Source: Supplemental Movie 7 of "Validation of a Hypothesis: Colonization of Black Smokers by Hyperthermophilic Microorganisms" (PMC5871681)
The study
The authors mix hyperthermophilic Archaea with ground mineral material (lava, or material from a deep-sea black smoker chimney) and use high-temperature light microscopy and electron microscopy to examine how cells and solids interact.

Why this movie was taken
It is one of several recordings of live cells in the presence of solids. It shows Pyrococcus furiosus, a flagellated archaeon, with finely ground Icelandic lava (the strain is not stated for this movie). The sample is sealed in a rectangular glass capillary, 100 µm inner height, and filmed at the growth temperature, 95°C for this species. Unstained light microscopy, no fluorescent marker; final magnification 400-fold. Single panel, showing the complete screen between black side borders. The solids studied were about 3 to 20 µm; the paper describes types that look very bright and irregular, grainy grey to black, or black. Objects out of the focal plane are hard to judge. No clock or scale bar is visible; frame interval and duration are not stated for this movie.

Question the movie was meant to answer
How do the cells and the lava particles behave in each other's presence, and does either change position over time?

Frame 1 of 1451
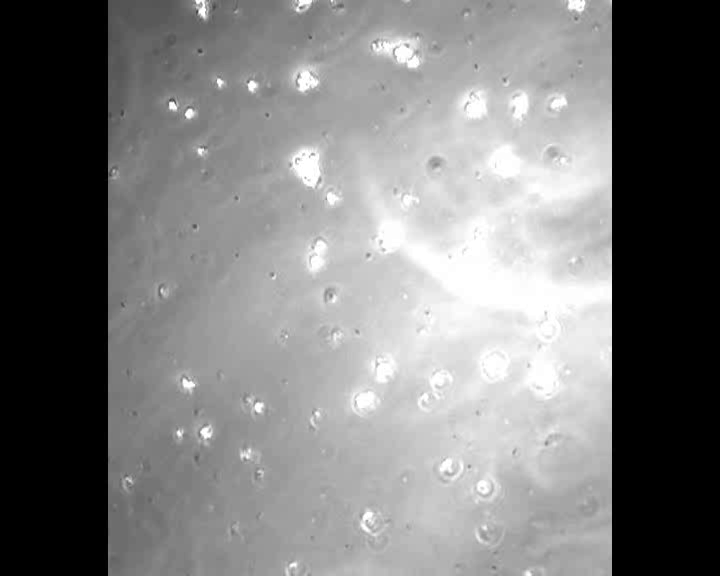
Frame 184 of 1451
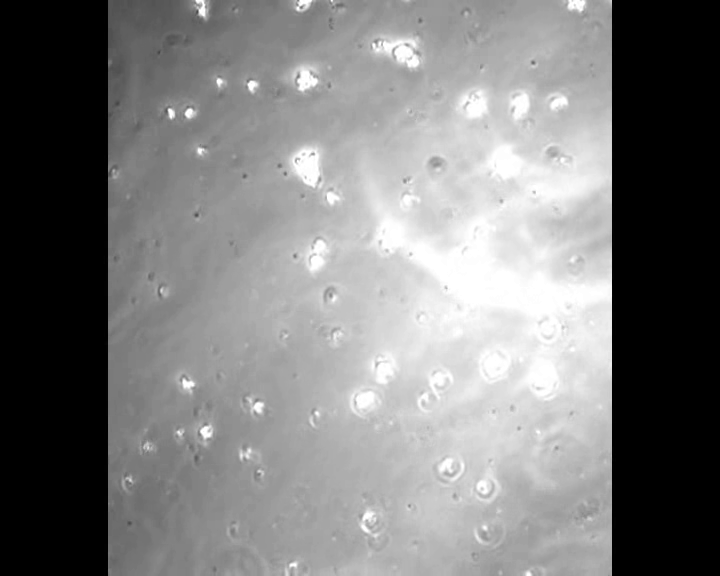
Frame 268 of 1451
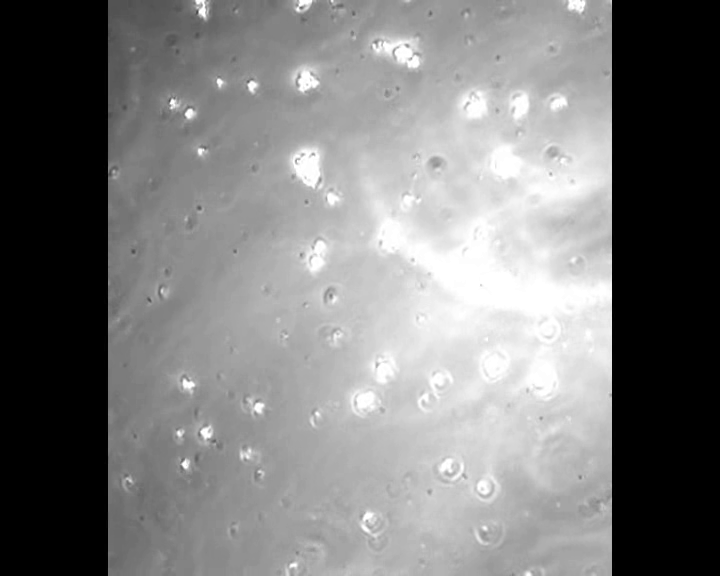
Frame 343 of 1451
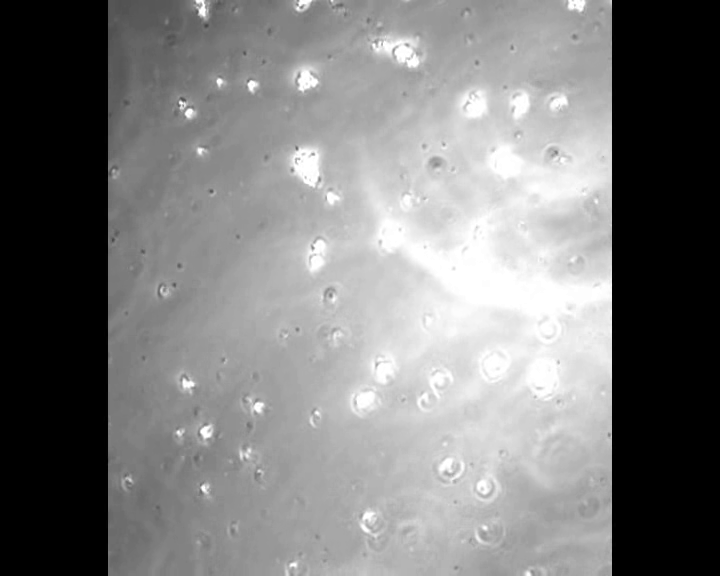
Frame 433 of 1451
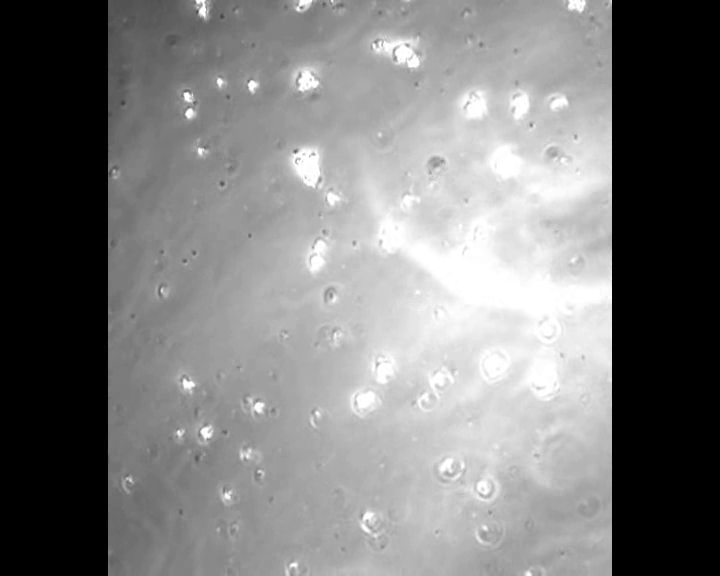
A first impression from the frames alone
One loose lava grain visits a chain of fixed grains in turn, following their edges. Read as one path, the row grain goes from its first partner to the first row grain (about 704-778), the second row grain (829-870), the broad end of the triangular grain (1084-1160), its corner (1273-1284), along its flank (1325-1408) and onto the tip grain (1450). It repeatedly slows or turns beside a fixed grain and crosses the gaps between them. A grain carried by uniform drift should not curve around so many neighbours. Inference: attached cells whose archaella pull on nearby surfaces, weak grain-grain attraction through cell or mineral filaments, or rolling and deflection by flow near the glass. No driving cell is resolved, and the fixed grains are dense here, so some encounters are expected by chance.

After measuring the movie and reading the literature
One drifting lava grain touches five stuck grains
In one movie of living Pyrococcus, one of two loose lava grains drifts across the view and touches five stuck grains in turn; no pull towards the stuck grains was detected, and what makes the grain wander is untested.

Pyrococcus furiosus binds to mineral grains, and the source paper offers this movie as evidence that bound cells move small lava particles. The first reader noted that one loose grain visits a chain of stuck grains. There is no cell-free or killed-cell recording, so the cause of the motion cannot be tested here.

The path is real, but it is one path: 1 of 2 tracked loose grains. It starts beside one fixed grain, rounds two small grains in the row, overlaps the broad end of a triangular grain at about frames 1105-1160, backs away, rounds its corner and ends on the tip grain. It passes three grains clockwise and one anticlockwise. The second loose grain touches one or two. No chain appeared in four other movies; Movie 6 has one tracked grain that docks beside a single neighbour and stays.

Does the route need an attraction? The evidence leans against it without closing the case. Free dots, taken to be cells, drift rightward, more slowly in the first grain's region than in the second's (0.078 and 0.193 px/frame), and the grains share this pattern (0.113 and 0.257). The grain shows no inward motion, in a test that would have detected a pull of about 0.12 px/frame. Short-range stickiness makes simulated grains visit fewer neighbours.

Several measurements go the other way. Drift, plain diffusion and hard obstacles give five contacts in only 0.1-0.3% of runs, and 1-3% with the persistent wandering that the grain's displacement statistics require. A weak pull with persistence gives 4.5-9%, and its radial motion is compatible with that observed. The second grain slows near its neighbours. Dots drift slightly up, grains slightly down. The five-contact count was chosen after seeing the path, which makes the small probabilities hard to weigh.

The source of the persistence is open. A dark rim spot on the grain may be an attached cell, but it stays mostly on one side and movement does not line up with it significantly.

The paper reports grain movement and speculates that some flagella hold while others rotate. In the text and Figures 1 and 3 it shows neither the chain nor a motion control. Bacteria-driven beads and border-following swimmers are known. My reading: a real path, most likely drift, persistent wandering and collision (about 65%), with a weak pull not excluded. Loose grains without cells in the same flow would decide it.

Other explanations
1. Attached cells supply the persistence (the paper's reading). This is a separate question from the route, about 50%. For: A's MSD exceeds drift + diffusion; the Movie 6 grain leaves suddenly while free dots show no clear net drift there. A dark rim spot on A is deeper (25 grey levels) than on three fixed grains (6.5-15.5). Against: motion along the spot's direction is 0.033 +- 0.022 px/frame, not significant; the spot stays mostly upper left (resultant 0.69 in a check, 0.51; fixed grains 0.74-0.95), so its turning is weak and it may be partly optical.
2. Grain-grain attraction or tethering, about 15%. For: B slows near grains; the Movie 6 grain stays docked; a weak pull of 0.06 px/frame plus persistence (not MSD-matched) gives the highest P(>=5), 0.045-0.091, and its radial values (+0.017 +- 0.044, +0.010 +- 0.045) are compatible with those observed. Against: no inward motion for A, and B's is outward too (+0.06 to +0.09); A backs off the triangular grain; short-range wells of 2-6 kT lower the number of grains visited.
3. Flow bending round fixed grains, or other, about 20%: not separable here, because swimming cells are poor flow tracers.
4. Uniform drift alone: rejected (sweeps in both senses, retreat). Tracking, splice or stage artefact: rejected.

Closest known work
Nearest opened: PMC5871681 (source): same movie, says cells move lava grains. Left as new: only the description that one of two loose grains contacts five fixed grains in turn, with a drift and attraction test.
PMC5604384 (passages opened): beads carried by attached bacteria make helical runs with reorientations. Same: cell-carried particle with persistent wandering. Differs: E. coli, bulk fluid, no obstacles.
PMC6336149 (passages opened): theory of microswimmers that follow obstacle borders and pass between obstacle clusters. Differs: ideal circle swimmers, no cargo.
PMC4263178 (passages opened): P. furiosus flagella serve swimming, adhesion and cell-cell cables; no grain motion.
PMC12423643 (passages opened): surface dwell of swimming bacteria and haloarchaea; single cells.
PMC11116446 and PMC10807723 (abstract openings only): passive colloid pushed by swimmers; synthetic active-passive assemblies that orbit or hop.
No paper on archaea-carried mineral grains moving among fixed grains was found in this limited search.

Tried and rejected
First tracking attempt started at wrong coordinates and was discarded. The transplanted-path null (P = 0.001) ignores deflection and A's start beside a grain, so it is reported but not relied on. Slowing of A near grains: mild at most; slowing of B: present but one or two contacts only. Rim spot as engine: not significant. Short-range stickiness: lowers grain visits. The first distance table left out the ring grain that B reaches at the end; a check includes it. Stronger persistence (P up to 0.063) overshoots A's MSD and is not used. Physical speeds not claimed: pixel size and frame rate are not stated.

